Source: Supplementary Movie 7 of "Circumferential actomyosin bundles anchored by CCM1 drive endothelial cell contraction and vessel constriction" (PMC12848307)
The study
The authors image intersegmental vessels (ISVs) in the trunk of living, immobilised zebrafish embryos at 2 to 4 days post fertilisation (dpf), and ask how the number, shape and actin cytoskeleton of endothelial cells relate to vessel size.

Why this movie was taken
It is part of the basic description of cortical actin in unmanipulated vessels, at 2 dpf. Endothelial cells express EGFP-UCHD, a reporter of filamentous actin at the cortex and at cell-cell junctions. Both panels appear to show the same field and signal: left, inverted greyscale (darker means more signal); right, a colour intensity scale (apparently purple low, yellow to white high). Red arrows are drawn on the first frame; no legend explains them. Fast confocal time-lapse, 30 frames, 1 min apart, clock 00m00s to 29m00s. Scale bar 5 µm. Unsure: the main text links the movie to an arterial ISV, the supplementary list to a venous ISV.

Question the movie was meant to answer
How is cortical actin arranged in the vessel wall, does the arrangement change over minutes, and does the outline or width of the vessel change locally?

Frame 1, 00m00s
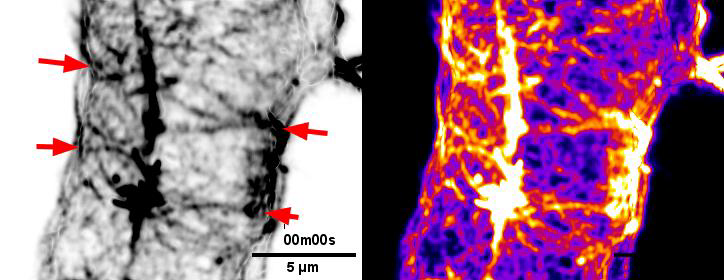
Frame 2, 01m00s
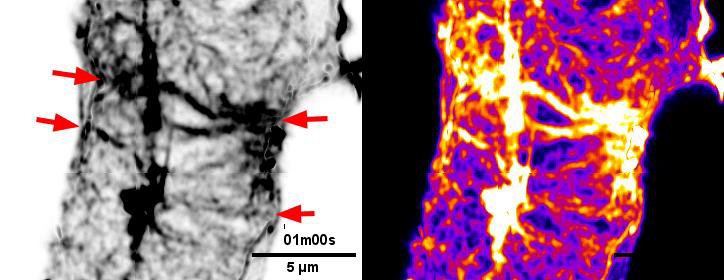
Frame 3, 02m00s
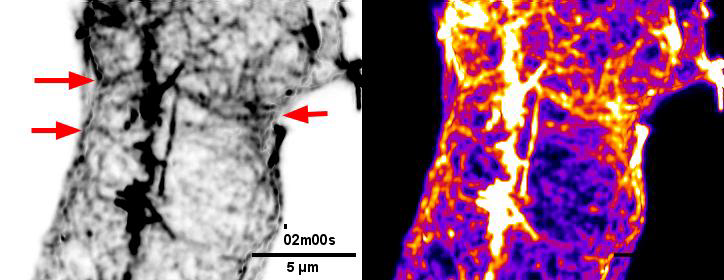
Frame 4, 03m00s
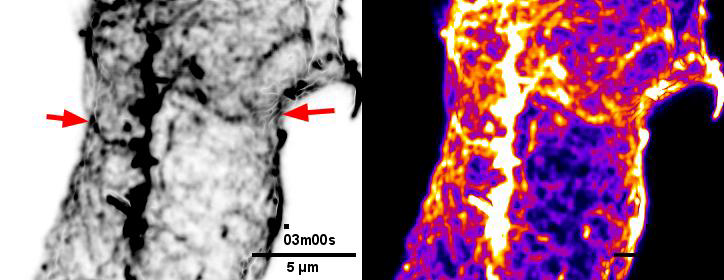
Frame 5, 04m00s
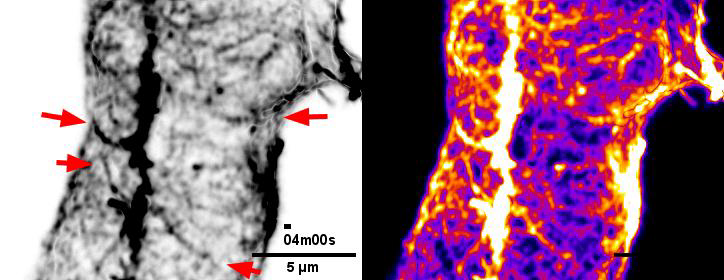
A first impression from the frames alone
A second actin line forms parallel to the junction, beside a gap in the main band, and is gone in about two minutes. Seen: at 01m00s the junctional band has a gap crossed by thin strands, and a faint strand lies beside it on the broad face. At 02m00s that strand is a distinct straight line parallel to the junction, under about 1 µm away by eye, tied to it by a short rung and enclosing a pale strip. By 03m00s it is broken and by 04m00s gone, while the main band is continuous again. Known: zebrafish endothelial junctions make cycling junction-based lamellipodia (PMC6119192), and a transient front line parallel to the old junction could belong to one. Inference: this may be a transient double junction or overlap front that helps repair or move the contact, and not an ordinary cortical bundle as the notes treated it. It was seen clearly once.

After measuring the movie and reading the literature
Brief actin rod beside a vessel cell junction
In one living zebrafish vessel, one straight actin line about 5 µm long appeared about 1 µm from a presumed cell-cell boundary and faded within about three minutes; it resembles actin rods seen elsewhere in the same study, and nothing shows that it was a second junction or repaired a gap.

The first reader's observation holds, for one event in one vessel. Beside the thick actin band that marks the presumed junction, a thin straight strand is absent at 00m, faint at 01m, sharp at 02m, broken at 03m and almost gone at 04m. Contrast at its position runs -6, 20, 108, 53, 22, -3 in frames 1-6. At 02m it is about 4.8 µm long, 0.24 µm wide and 1.06 µm from the band centre, tilted a few degrees from parallel. One search of all frames found nothing as strong; a second detector gave 75 and 61 elsewhere in frames 9 and 22, so only the sharp frame 3 strand stands out by both.

The interpretation, a second junction or overlap front that repairs or moves the contact, is not supported. The decisive tests, VE-cadherin, ZO-1 and depth, cannot be run on this single-reporter movie. What can be measured goes mostly against it. Junction-based lamellipodia are described as a protrusion with a new front junction, to which the old junction is pulled and merges. Here the intervening strip is pale, the strand stays at about x = 167 px, and the band recedes from 150 to 137 px. A phase shorter than a minute could be missed, so I leave this rival about 22%.

A role in gap repair also lacks support. The band is interrupted in 18 of 30 frames, only one of which (frame 2) has the strand, and the two frames where the strand is strongest have no interruption. The detector is not clean here: frames 9, 22 and 24 score at or above frame 2 beside their interruptions. Late interruptions also recur in the same places and are not independent.

The most likely reading, about 70%, is a short-lived straight actin rod: either a filopodium-like bundle from the spiky junction or a longitudinal cortical bundle, which I cannot separate. Movie 6 has one comparable rod for about seven frames, and Supplementary Figs 4c and 5a show such rods in several vessels. Against this, the present strand is linked to the junction by a rung, meets bundle ends, and lies in a vessel not otherwise longitudinal; the Movie 6 rod lasted longer and lay farther away.

The paper does not mention this strand: Fig. 4e skips its frames, and Supplementary Fig. 4a appears to use this vessel only for diameter. The nearest known structure is in the source paper; the nearest process is in PMC6119192. What remains is one unexplained rod close to a junction.

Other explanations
1. Front of a junction-based lamellipodium or transient double junction: about 22%. For: about 1 µm spacing, minutes scale, rung, simultaneous thinning of the band; PMC6119192 reports F-actin protrusions with median duration 6 min and two junction lines that merge. Against: no actin sheet seen at 1 min sampling, no advance, and the band recedes instead of being drawn forward. A sheet phase of under a minute could be missed (stages at 36-120 s in that paper). VE-cadherin and ZO-1 tests cannot be run.

2. Gap repair: not supported. Interruptions of the band (8 rows or more) occur in 18 of 30 frames. Only frame 2 has the strand, faint (51). The two frames where the strand is strongest (3 and 4) have none. Of the other 17 interrupted frames, scores beside the gap were 16-75; frames 9 (75), 22 (65) and 24 (52) reach or exceed the frame 2 score, so the detector alone does not cleanly exclude lines there, though none resembles the strand by eye in the frames viewed. The late interruptions recur at the same places, so they are not independent events. A causal role in one early event cannot be excluded.

3. Ghost from movement or deconvolution artefact: about 5%. Against: three frames, no general doubling, a shape unlike the band. For: frame-to-frame shifts and a tear exist.

Remaining about 3%: other, such as a line at another depth in the projection.

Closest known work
PMC12848307, source (opened): longitudinal actin rods and circumferential bundles at 2 dpf with the same reporter; nearest known structure. What is left: one rod about 1 µm from a junction, linked by a rung, lasting about 3 min.

PMC6119192 (opened): same EGFP-UCHD reporter; junction-based lamellipodia in the DLAV and 2 dpf dorsal aorta; nearest known process. Same: minutes scale, a line beside a junction. Differs: here no sheet, no advance, no merger, no junction marker, different vessel.

PMC7815704 (opened): JAIL, 1-5 µm, about 5 min, close gaps. Same: scale. Differs: sheet-like, verified by VE-cadherin, largely cultured cells.

PMC8380458 (opened, passages only): Rasip1 in zebrafish junctions; no matching passage found.

Search hits not opened: PMC11564304, PMC5738342, PMC12454053.

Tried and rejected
Ghost doubling by autocorrelation away from the strand: none found. All-frame line search: supports uniqueness of frame 3, less so frames 2 and 4. Gap-line co-occurrence over all frames: no support for a gap role. First Movie 6 search had a box reaching the junction and its scores were dropped; repeated in a tight box away from the junction. Myosin on a matching line in Movie 8: none could be matched. First script failed on an import.

